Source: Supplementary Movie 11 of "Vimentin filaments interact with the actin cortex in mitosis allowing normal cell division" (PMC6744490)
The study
The authors express full-length vimentin, or versions with the C-terminal tail shortened to different lengths, in cultured cells and follow where the protein goes and how the cells divide.

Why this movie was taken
It belongs to the series comparing tail truncations. The cells are SW13/cl.2 human adrenal carcinoma cells, which have no vimentin of their own, transfected with vimentin(1-448), which lacks the last 18 of 466 residues. The plasmid makes untagged vimentin(1-448) and, separately, a red fluorescent protein (not displayed here). Green is most likely a small tracer amount of GFP-vimentin(1-448), as in the paper's other live experiments; the legend for this sequence does not spell this out. Grey is transmitted light (DIC). Single panel, live wide view of several cells, one frame about every 15 min; the printed clock (h:min:s) runs from 0 to about 4 h. No scale is given for the movie.

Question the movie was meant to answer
How does a cell carrying this truncated vimentin go through division, and where is the green signal before, during and after it?

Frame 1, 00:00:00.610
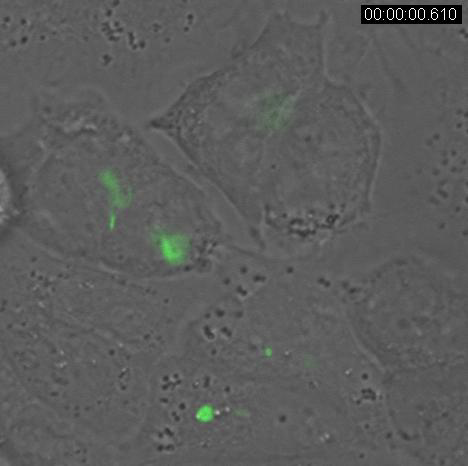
Vimentin is an intermediate-filament protein: its rod domains pair into coiled coils, which assemble into filaments that normally spread from around the nucleus through the cytoplasm. At mitosis this scaffold has to clear the way for the spindle and furrow. In other work, mitotic kinases phosphorylate vimentin, mainly in its head domain, and blocking this leaves a filament bridge between daughters [PMC3861614]; some cell types disassemble the filaments, while others keep them and move them to the periphery. The tail could influence that reorganisation through its contacts with other filaments or with cortical actin. Because SW13/cl.2 cells make no vimentin of their own, what happens here tests vimentin(1-448) without a normal partner to rescue it.

At the start, the cells in view are mostly spread and attached, and none shows an obvious furrow or metaphase plate. The presumed GFP-vimentin(1-448) tracer marks no extended network. One cell, or two closely apposed cells, holds a curved bundle with a short rod beneath its bend, plus a dense mass near the edge. The broad neighbour, which may also be two abutting cells, has a diffuse central patch, and a flatter cell below carries compact bodies. These are probably bundled filaments or aggregates, though dim, thin filaments could escape detection. Unequal signal probably reflects variable transfection. Which cell will divide is not yet clear; the left-edge cell, brighter in DIC, may be rounded, but it is mostly out of view.

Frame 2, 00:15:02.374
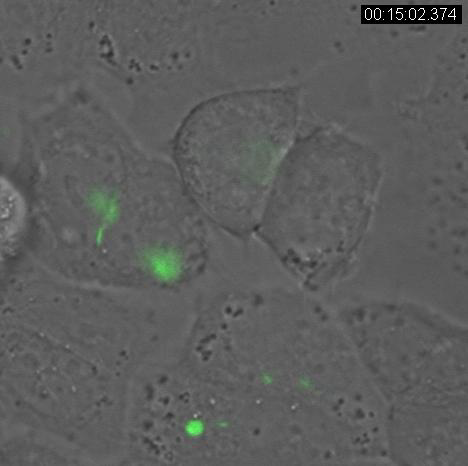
The upper, tracer-bearing cell is drawing in its edges and thickening, which may be the first step of mitotic rounding. Its pointed extensions have shortened, its free margin now bulges as a smooth arc, and a straight contact separates it from a second cell that stays angular. The two filled one broad outline earlier, so they are probably abutting cells whose shared border has become easier to see as they contract. Late cytokinesis could also leave two bodies with a straight interface, but the pair is unequal in shape, only one side has smoothed, and neither a furrow nor chromosomes were seen.

The visible vimentin(1-448) tracer lies in only one of the two bodies, as a faint, spread patch against the contact. It may be a clump lying above or below focus rather than dispersed protein, because its summed signal is close to that at the start. If these are separate cells, the difference probably reflects which of them took up the plasmid.

The neighbouring non-dividing cells keep their bundle, rod and dense mass at nearly the same spacing, suggesting stable assemblies. The left-edge cell, now more in view, does look rounded.

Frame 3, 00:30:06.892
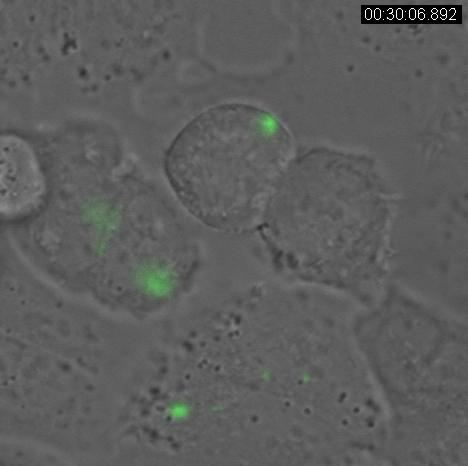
The upper, tracer-bearing cell is probably rounding up to enter mitosis: its angular outline has become a near-circle and its straight border with the neighbour has begun to peel into a curve. In mitotic cells generally, weakened adhesions, a stiffening actomyosin cortex and rising internal pressure make room for the spindle. The neighbour stays broad with a ragged edge, so the two are behaving as separate cells, with one approaching division. No chromosome plate is visible yet, so the mitotic stage is unconfirmed.

The vimentin(1-448) tracer in this cell now forms one compact focus against the cortex, away from its former place at the contact. Rounding may have carried a preformed aggregate there, or scattered material may have been gathered in. Brightening alone does not show new assembly, because the focal plane has shifted. That shift also probably explains why the left neighbour's rod has blurred, while its dense mass persists.

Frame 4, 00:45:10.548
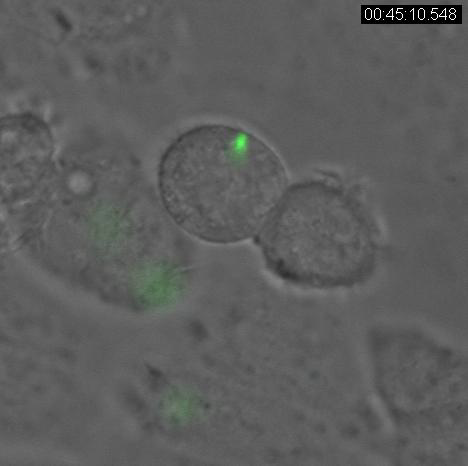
The tracer-bearing cell has probably completed most of its mitotic rounding. Its outline is now smooth and nearly circular, as expected when a contractile cortex pulls evenly around a pressurised cytoplasm, and it touches its neighbour along only a short contact. I still see no chromosome plate or furrow, so prometaphase or metaphase is a guess.

The vimentin(1-448) focus has persisted through this rounding as a short, dense body with a fainter inward tail. It remains close to the cortex but has shifted along it, away from the neighbour. Its survival suggests an aggregate or tight bundle that mitotic kinases have not dissolved, although a soluble pool could be too dim to see. Cell rotation or cortical flow could have moved it.

The neighbour also looks narrower and has small protrusions on its free side. It may be retracting, but focus is now higher, so the section may simply cross a narrower level. The same shift explains the blurred tracer in the flatter cells, which need not mean disassembly.

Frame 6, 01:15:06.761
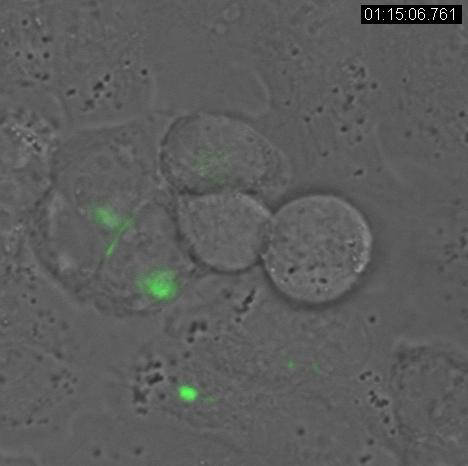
The tracer-bearing cell has divided. Within 15 min of its near-spherical stage, a cleavage plane separated it into two bodies, too fast for this sampling to show anaphase or the furrow closing. This confirms that its rounding was mitotic. The upper daughter is now lower and broader with a thin margin, so it is probably re-adhering and spreading. Its sister remains plump, though a fine bridge or incomplete abscission cannot be excluded.

The vimentin(1-448) body changed place during cleavage. Having sat close to the outer cortex, it appeared at 01:00 beside the new interface, wholly on the upper daughter's side, and by 01:15 was a faint, more central patch. The cell may have turned, or cortical flow toward the furrow may have carried the body. A compact aggregate surviving mitosis would pass mostly to one daughter, unlike a dispersed pool. Its later fading needs no disassembly, because focus has dropped toward the substrate, sharpening the flatter cells' persistent rod, bundle and bodies. In the left cluster this also reveals a border between the bundle and the dense mass, which probably lie in two abutting cells; the rod lies along that border.

The neighbour without visible tracer was a smooth oval at 01:00 and is now a sphere, so its earlier retraction was probably real, and it may be entering mitosis.

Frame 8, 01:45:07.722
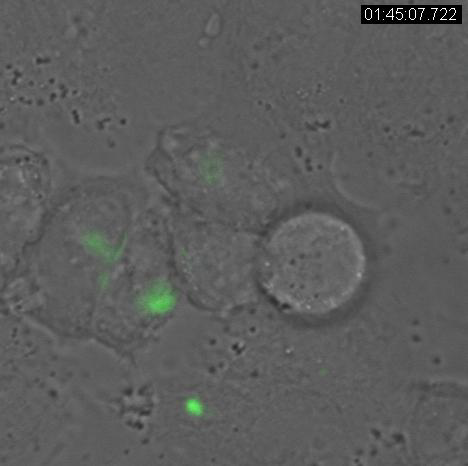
Both daughters are leaving mitosis and spreading. The lower sister has gone from plump and smooth-edged to flat and angular, mostly within the first 15 min, while the upper one has grown an irregular, lobed margin. As mitotic kinase activity falls, cells generally relax cortical tension and rebuild adhesions, and these shape changes fit that.

The upper daughter keeps its vimentin(1-448) as a faint central patch, with no visible spread into a filament network. The lower sister now shows faint specks near its outer edge, first one and then a short row, so inheritance looks very unequal rather than all-or-none. The specks may be inherited fragments brought into focus by flattening, or newly assembled particles.

The tracer-free sphere has stayed round for 30 min without a furrow. Mitosis remains likely, but detachment is possible. In the left cluster, the border between the bundle and the dense mass remains visible, supporting two abutting cells; both assemblies persist.

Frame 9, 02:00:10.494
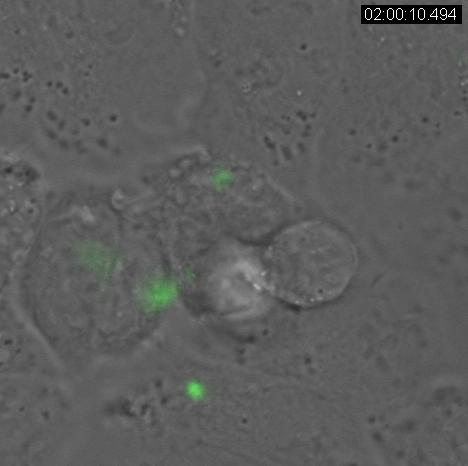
The tracer-free sphere has probably divided, which favours mitosis over the detachment I left open. After at least 30 min as a sphere, it has been replaced within one 15 min gap by a smaller sphere, about five-sixths as wide, joined to a second plump body across a narrow, granule-lined contact. The second body is blurred and overlies the lower sister of the first division, so this spindle was probably tilted, leaving one daughter higher. Sampling again missed anaphase and furrowing. The alternative, that the lower sister itself has rounded up, is less likely because the sphere has also shrunk. This cell, with no visible vimentin(1-448), cleaved as abruptly as the tracer-bearing one but had stayed round longer, through four frames (01:00 to 01:45) against two (00:30 and 00:45). The visible aggregate therefore did not obviously prolong mitosis in its own cell, though one pair cannot show a difference and undetected protein is possible.

The upper daughter's vimentin(1-448) now appears as a compact focus, still without a network. Focus has probably risen, since the left cell's bundle has blurred, so the aggregate may simply lie high in the cell rather than having condensed. The lower sister's specks persist, supporting very unequal inheritance.

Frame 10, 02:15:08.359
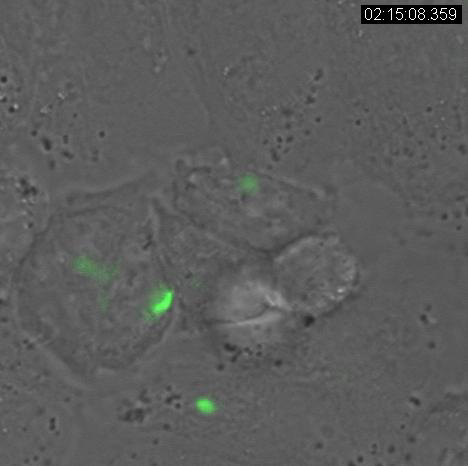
The second pair of daughters is starting to leave mitosis. The right-hand daughter has lost its circular outline within 15 min, gaining a corner and a rough, granular outer edge, as expected when cortical tension falls and the cell begins to re-adhere. Its partner still appears as a blurred, creased dome above the lower sister of the first division, consistent with the tilted division I proposed and with slower settling from a higher position.

In the first pair, the upper daughter is now elongated and the lower sister fills a wedge between its neighbours. A continuous border separates them, though this cannot establish abscission.

The upper daughter's vimentin(1-448) stays a single focus of almost unchanged brightness and size. In the left cluster, the dense mass has changed more: its diffuse patch is now a narrow, bright crescent against the cell border. Lower focus contributes, since the flatter cell's compact body has also sharpened, but the mass stayed broad at 01:15 and 01:30 when that body was sharper still. The mass has therefore probably condensed, or been pressed toward the substrate. The lower sister's specks have nearly vanished, so their inheritance remains uncertain. More than an hour after division, no extended vimentin network is visible.

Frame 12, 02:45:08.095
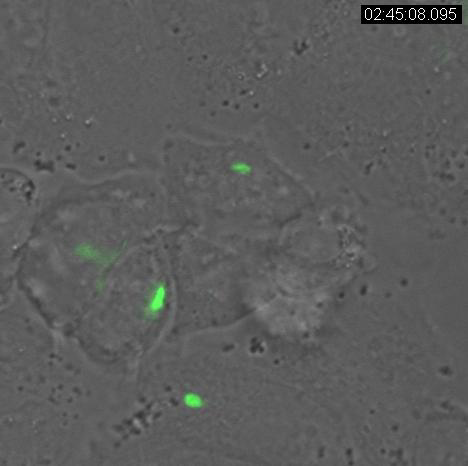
The first pair of daughters has largely returned to a spread interphase-like shape. The upper daughter has become flat and angular with a broad thin margin, while its lower sister holds a smooth, concave free edge, as expected when contractile tension pulls between adhesion sites.

The upper daughter's vimentin(1-448) is now a sharp, short rod, visible by 02:30. Its summed signal has stayed nearly level since 01:15 while its peak has risen about sixfold, so the same material has come into focus or compacted and new assembly need not be invoked; the daughter's flattening probably brought it down. The rod carries only about 40% of the signal that the in-focus mitotic body had at 00:45, although the compact body in the flatter cell has not dimmed. Some protein may have been lost to fragments or a soluble pool, or the optical section may have caught the two shapes differently. At least 1 h 45 min after division, no network is visible, suggesting that this inherited aggregate does not readily feed a filament scaffold.

The second pair is re-spreading more slowly: the right-hand daughter has flattened, with granules gathered at its outer edge, and its partner's creased dome has softened but remains blurred, probably still lying over its neighbour. Neither shows tracer.

In the left cluster, a clear curved border now strengthens the two-cell reading, and both assemblies persist without division.

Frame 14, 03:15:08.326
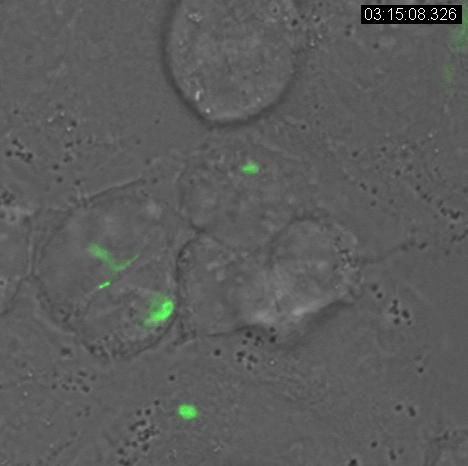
A third cell, above the first daughters, has probably rounded up for mitosis. A large, smooth body with a steep, dark rim now stands where only faint, thin margins were visible 15 min earlier. A flat cell contracting its cortex and releasing adhesions could do this, but I see no chromosome plate or furrow, and a loose cell drifting in is equally hard to exclude. It shows no visible tracer.

The second pair's raised daughter is settling: its blurred dome now ends in a straighter, sharper free edge.

The first upper daughter has lost some of its broad margin, so its spreading is not steady. Its vimentin(1-448) rod persists without a network, now about 2 h after division. In the left cluster, the bundle and rod have sharpened while the dense mass shows a curved rim around a paler centre. A focal change could reveal both, so neither establishes new assembly; the compact body in the flatter cell also persists.

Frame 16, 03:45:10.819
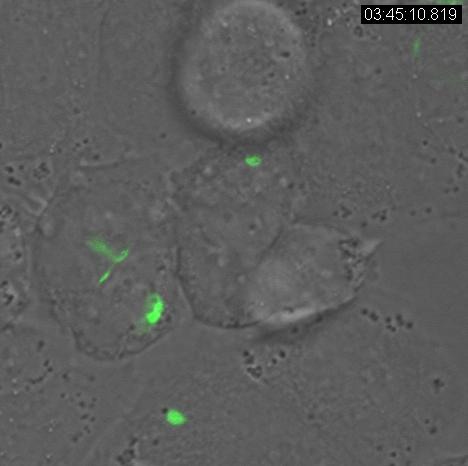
The third cell has stayed round for at least 30 min without a furrow, and more of its oval outline has come into view as the field shifts. That fits a mitotic hold before anaphase, as in the tracer-free cell that later divided, but a detached cell remains possible.

The second pair can no longer be told apart. The raised dome and the cell with granules now share one continuous outline, with a steep free edge along one side and a pointed protrusion at the other, and no border shows between them. Their spreading fits renewed adhesion, but whether two daughters overlap here or the furrow has regressed cannot be decided. The first daughters are ambiguous too: the notch between them has smoothed out at the left margin, yet a short oblique line still runs inward near their former border, so separate, overlapping cells remain likely.

The vimentin(1-448) rod in the upper daughter persists, now as a small oval near the rounded cell. In the left cluster, the short rod has swung from a shallow tilt at 03:15 to a steeper one and still lies beneath the bundle's bend, as it did early on; the dense mass stays compact and elongated. A flat cell at the field's edge also carries a short rod and faint streaks of tracer. None of these assemblies has spread into a visible network.

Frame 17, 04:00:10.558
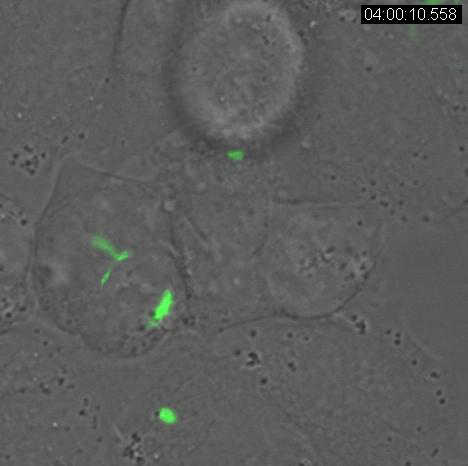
The region formed by the second division is now flat and attached. Its thick, steep free edge has given way to a thin line, and a broad thin margin lies where the pointed protrusion was. Focus has probably dropped toward the substrate, which exaggerates this flattening, but loss of the steep edge fits continued cortical relaxation and re-adhesion. Only one outlined cell is visible there, so whether both daughters remain separate is unresolved.

The third cell has stayed round for at least 45 min without a furrow, so its division remains unproven. An oblique line near the former border between the first daughters is now sharper, which favours two closely apposed cells over fusion, although it does not cross the whole width.

The vimentin(1-448) rod probably still lies in the upper daughter, beside the rim of the rounded cell, at least 3 h after division. In the left cluster, the dense mass remains a narrow, elongated body and the bundle and rod hold their arrangement. Overall, this truncated vimentin appears as compact assemblies before, during and after division, without blocking cleavage or visibly rebuilding a network.

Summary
Vimentin normally forms a filament scaffold that must reorganise for mitosis. In these vimentin-null cells, the presumed GFP-vimentin(1-448) tracer instead marks compact bundles and aggregates, with no extended network visible at any time, though thin or dim filaments could be missed.

A tracer-bearing cell drew in its angular edges by 0:30 and was nearly spherical at 0:45, its vimentin held as one dense cortical body. It had cleaved by 1:00, with the body now beside the new interface, and its daughters flattened between 1:15 and 2:45, as expected when cortical tension falls and adhesions rebuild. The body stayed mainly or wholly in the upper daughter, becoming a short rod still present at 4:00.

A neighbour without visible tracer was smooth and round from 1:00 to 1:45 and had probably divided by 2:00. Its two products re-spread, but from 3:45 only one outline could be followed there. A third cell was round from 3:15 to 4:00 without a furrow. Compact assemblies in non-dividing cells persisted throughout, although focus changes altered their apparent size and brightness.

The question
Partly answered. One cell with visible vimentin(1-448) rounded and cleaved, so this assembly did not prevent cleavage, and the cell was round no longer than its tracer-free neighbour. Before division its signal was a diffuse central patch (0:00), possibly out of focus; during rounding it was a cortical focus (0:30 to 0:45); afterward it lay beside the new interface, then in one daughter as a patch, a focus and finally a rod (1:00 to 4:00). No network was rebuilt in the 3 h after cleavage. The authors' full-length movies look different: the tracer spreads through the mitotic cell, and in one of them both daughters carry tracer and regain a spread, fibrous pattern within about 30 min. Asymmetric inheritance also occurs in their vimentin(1-459) series, so it is not peculiar to this truncation, and another vimentin(1-448) division in their series ends in mitotic catastrophe. Metaphase, anaphase and furrow closure fell between frames, chromosomes were not recognisable, and abscission is unproven. A few single cells cannot show how often losing the tail's last 18 residues changes the outcome.

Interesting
First, vimentin was inherited very unequally (1:00 onward). A body that resists mitotic disassembly would pass mostly to one daughter, as aggresomes do in other dividing human cells [PMC1750924] and as vimentin-bound aggregates do in stem cells [PMC7658978]. The bias is clear; faint specks in the sister (1:30 to about 2:15) leave its share uncertain. The inherited rod carries about 40% of the in-focus mitotic signal, so partial loss to fragments or a soluble pool is possible. Three-dimensional imaging and FRAP across several divisions would test inheritance and exchange.

Second, the aggregate moved from the outer cortex (0:45) to the new interface (1:00). In the companion vimentin(1-448) movie the tracer also goes from the cortex to beside the interface in one daughter. Flow of the cortex toward the furrow could carry it; cell rotation could look the same. Imaging every minute with an actin marker would separate them.

Third, borders within both sister pairs became hard to follow late. The second pair shows one outline from 3:45, whereas an oblique line persists between the first sisters. Furrow regression would leave binucleate cells; overlap or focus is equally plausible, so confidence is low. Membrane, DNA and midbody markers, compared with full-length vimentin, would decide.

Fourth, the left cluster's dense mass narrowed from a patch to an elongated bar between 2:00 and 2:15 and stayed so, while the nearby rod changed its tilt beneath the bundle's bend without leaving it. Persistence is solid; condensation is likely but not separable from a change in height. Z-stacks would tell.

